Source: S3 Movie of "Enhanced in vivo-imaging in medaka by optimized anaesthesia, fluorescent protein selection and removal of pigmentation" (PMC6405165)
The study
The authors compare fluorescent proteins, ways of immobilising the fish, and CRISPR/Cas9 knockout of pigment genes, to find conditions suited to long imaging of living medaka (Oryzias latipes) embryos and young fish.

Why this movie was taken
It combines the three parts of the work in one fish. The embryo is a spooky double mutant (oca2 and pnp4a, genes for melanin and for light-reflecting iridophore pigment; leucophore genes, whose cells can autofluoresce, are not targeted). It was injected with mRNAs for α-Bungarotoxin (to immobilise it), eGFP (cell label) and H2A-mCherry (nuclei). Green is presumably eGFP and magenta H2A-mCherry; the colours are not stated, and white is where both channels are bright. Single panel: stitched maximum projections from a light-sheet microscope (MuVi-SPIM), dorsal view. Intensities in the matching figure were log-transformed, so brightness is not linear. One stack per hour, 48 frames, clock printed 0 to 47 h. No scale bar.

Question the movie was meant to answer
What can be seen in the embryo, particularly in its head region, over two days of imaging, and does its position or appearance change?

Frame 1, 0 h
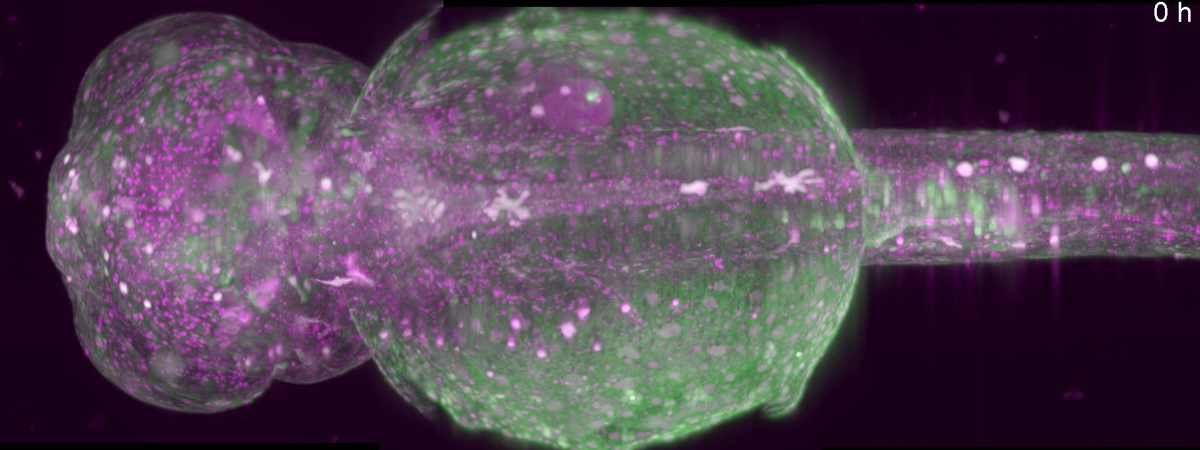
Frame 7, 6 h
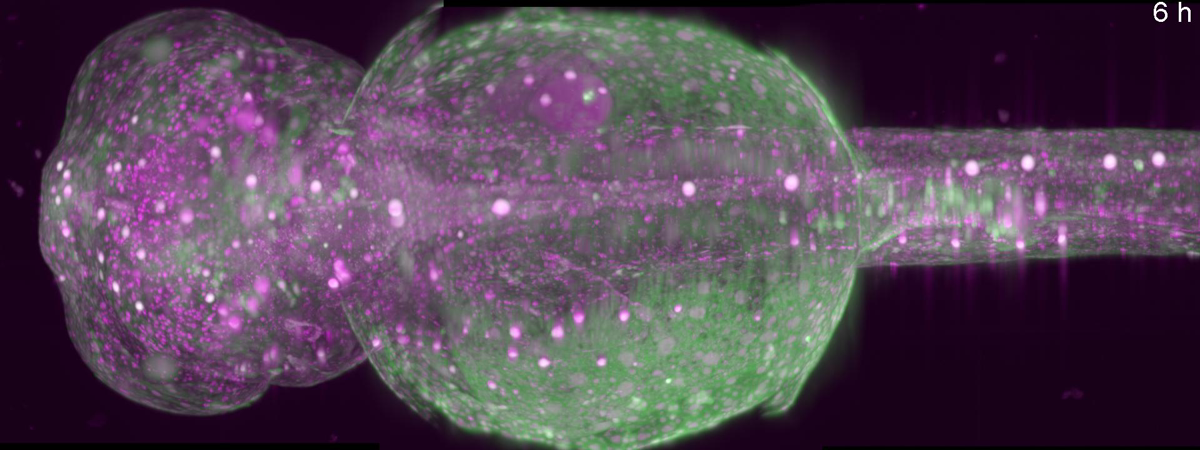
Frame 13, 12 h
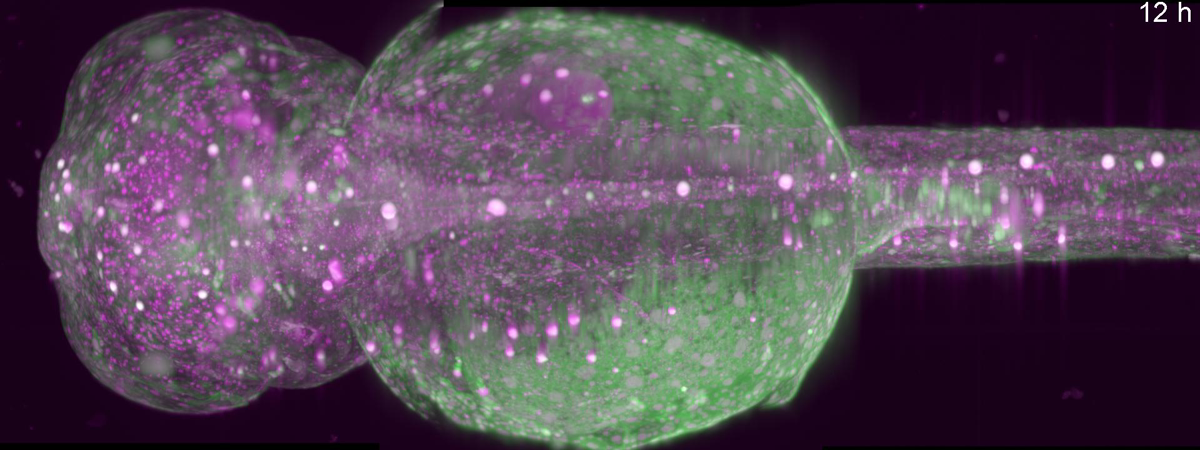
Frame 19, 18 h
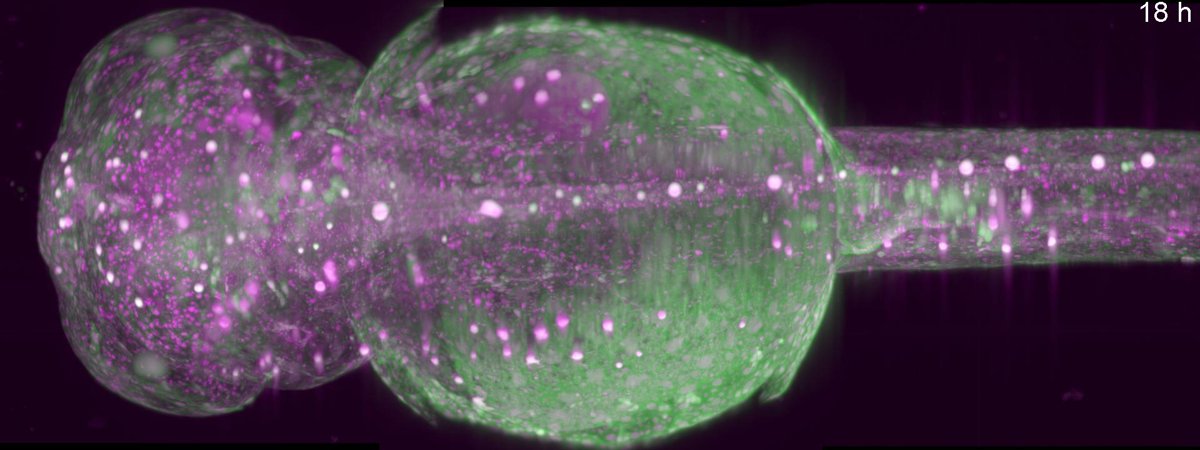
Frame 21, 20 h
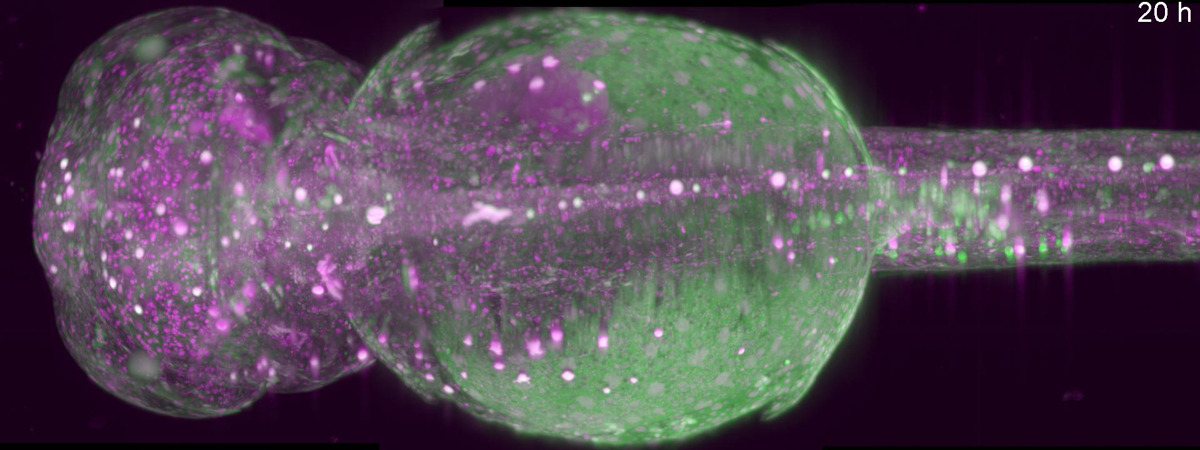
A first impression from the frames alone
Near-synchronous pigment compaction within the first hour. Seen: branched midline cells at 0 h are compact spots by 1 h in nearly the same places; a lateral cell near the rear of the yolk also loses a long curved arm. Known: leucophores move pigment reversibly. Inference: one shared trigger at the start of imaging, such as laser light, mounting stress or adrenergic tone, reached all these cells. If so, this is an unplanned readout of how imaging itself affects the fish. Large tail cells were already compact, so the trigger may have acted earlier there.

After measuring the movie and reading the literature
Fluorescent pigment cells pull in during first hour
In one immobilised medaka embryo, 8 of 11 tracked fluorescent cells shrank by more than a quarter-fold, several from branched shapes to round spots, in the first hour of a two-day recording, but nothing in the recording can say whether imaging light, recovery from handling or another change was the cause.

Cause first: it is untested. The movie has one fish, one frame per hour and no dark, unmounted or drug control.

Leucophores are light-scattering pigment cells that can spread or gather their pigment, and they autofluoresce. The spooky embryo should still have them, since only oca2 and pnp4a are knocked out.

The observation holds. Between 0 and 1 h, 8 of 11 tracked cells shrink more than 1.25-fold, and the median is 1.96-fold against 0.87-1.18 in all other intervals. Four of the 11 are clearly branched at 0 h and none at 1 h. They stay in place while brightness is flat, and a lateral head object also rounds up. Exceptions: cell F3 does not shrink; the arm of the yolk-rear cell is lost by eye but not by measurement; and three of four large tail cells were still finishing rather than already compact.

That this is pigment gathering in leucophore-type cells is an inference, about 80%, from position, two-channel fluorescence and reversibility. No marker or membrane label is present.

A shared trigger is plausible but unidentified. At 20 h, 5 of 11 cells enlarge and 4 of 11 shrink again by 21 h, with the lateral object following. One of these, in the tail, is doubtful because of nearby green dots. The event falls in the hour when the tail shifted about 15 px, which suits a handling-like disturbance. Against that, cell B was irregular from about 14-16 h, and cells C and D did not respond. A pause in imaging would also fit and cannot be checked. Some flank cells were mildly stellate later, and one over the oil drop looked branched for about 15 h, by eye. Hourly light alone therefore does not keep every cell compact, though it could still have started the change.

I lean to recovery from a nerve-driven spread state after mounting (40%), since potassium is reported to disperse medaka leucophores. Light follows (30%), then another chamber effect (25%). The first reader's 'one trigger at the start of imaging' is thus possible, not shown.

The paper does not report it. Fig 6B shows only the 0 h branched state; Fig 5, S3 and S4 do not address it, and the other two movies cannot. The nearest paper, on killifish embryos, shows fluorescent leucophore-like cells aggregating with melatonin. What remains new is an unremarked medaka case, useful mainly as a warning about first frames.

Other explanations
1. Imaging light aggregates the pigment, about 30%. For: timing with the first stack; light-induced aggregation in medaka xanthophores (Oshima 1998, seen only as a reference in PMC3734035). A missed or delayed stack before 20 h could explain that event too; no time stamps exist to test this. Against: tilapia erythrophores disperse, not aggregate, at middle/long wavelengths; visible light first disperses zebrafish melanosomes; 5 of 11 cells enlarge at 20 h and others look branched later while the movie shows hourly frames, so hourly light alone does not keep all cells compact. This does not exclude light as the first trigger.
2. Background, darkness, temperature or hormonal change on entering the chamber, about 25%. Melatonin aggregates leucophore-like cells in killifish embryos. No data here.
3. No shared trigger, a coincidence of independent movements, about 5%: the 0-1 h median (1.96) lies far outside the other 46 intervals (0.87-1.18), but the cells were hand-chosen.
Separate questions: whole-cell retraction instead of pigment transport, about 10%; artefact of focus, bleaching or drift, under 2% (Fig 6B shows the branched state).

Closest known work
Nearest: PMC7593555 (passages read): fluorescent leucophore-like cells in Arabian killifish embryos aggregate with melatonin; cites Iga 1978 for K+ dispersing medaka leucophores. Same: fluorescent leucophore-type pigment aggregating in a live embryo. Differs: species and an applied drug. What is left as new: the same kind of compaction in medaka, undrugged apart from the injected toxin mRNA, at the start of a light-sheet recording, with partial reversal later.
PMC3368913 (passages read): reef-fish fluorescent chromatophores aggregate with K+, noradrenaline and MCH; same area readout, different cells.
PMC3734035 and PMC3925314 (passages read): direct light responses of tilapia chromatophores; possible trigger, other cell types.
PMC3906139 (passages read): light first disperses zebrafish melanosomes, then slowly aggregates them in older larvae; embedded fish, different cells.
PMC5886393 (passages read): leucophores occupy the medaka dorsal midline. Oshima 1998 and Iga 1978 were not readable.

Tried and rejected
- Bleaching or display change: field means flat.
- Drift or stitching: shifts of a few px at 0-1 h.
- Stage jump at 20 h: small debris did not move; the automated 14.9 px 'debris' shift of a check came from light streaks that follow the body and was discarded.
- 45 h event as aggregation: red/green misregistration.
- Yolk-rear cell arm: re-measured at two thresholds, not confirmed.
- My first wording that only B and the lateral cell re-spread: wrong; 5 of 11 tracked cells enlarge.
- Area-filtered count of branched objects gave 3-4 of 8-9 large midline/tail objects at 0 h and 0 of 8 at 1 h; at a low threshold it also counts merged neighbours later, so it was not used for late events.
- Tracks T4 (after 20 h), H2, H3 (late) and T6v jumped, H1 had gaps; all were left out of the 11.
- A 20 h imaging pause: not testable.

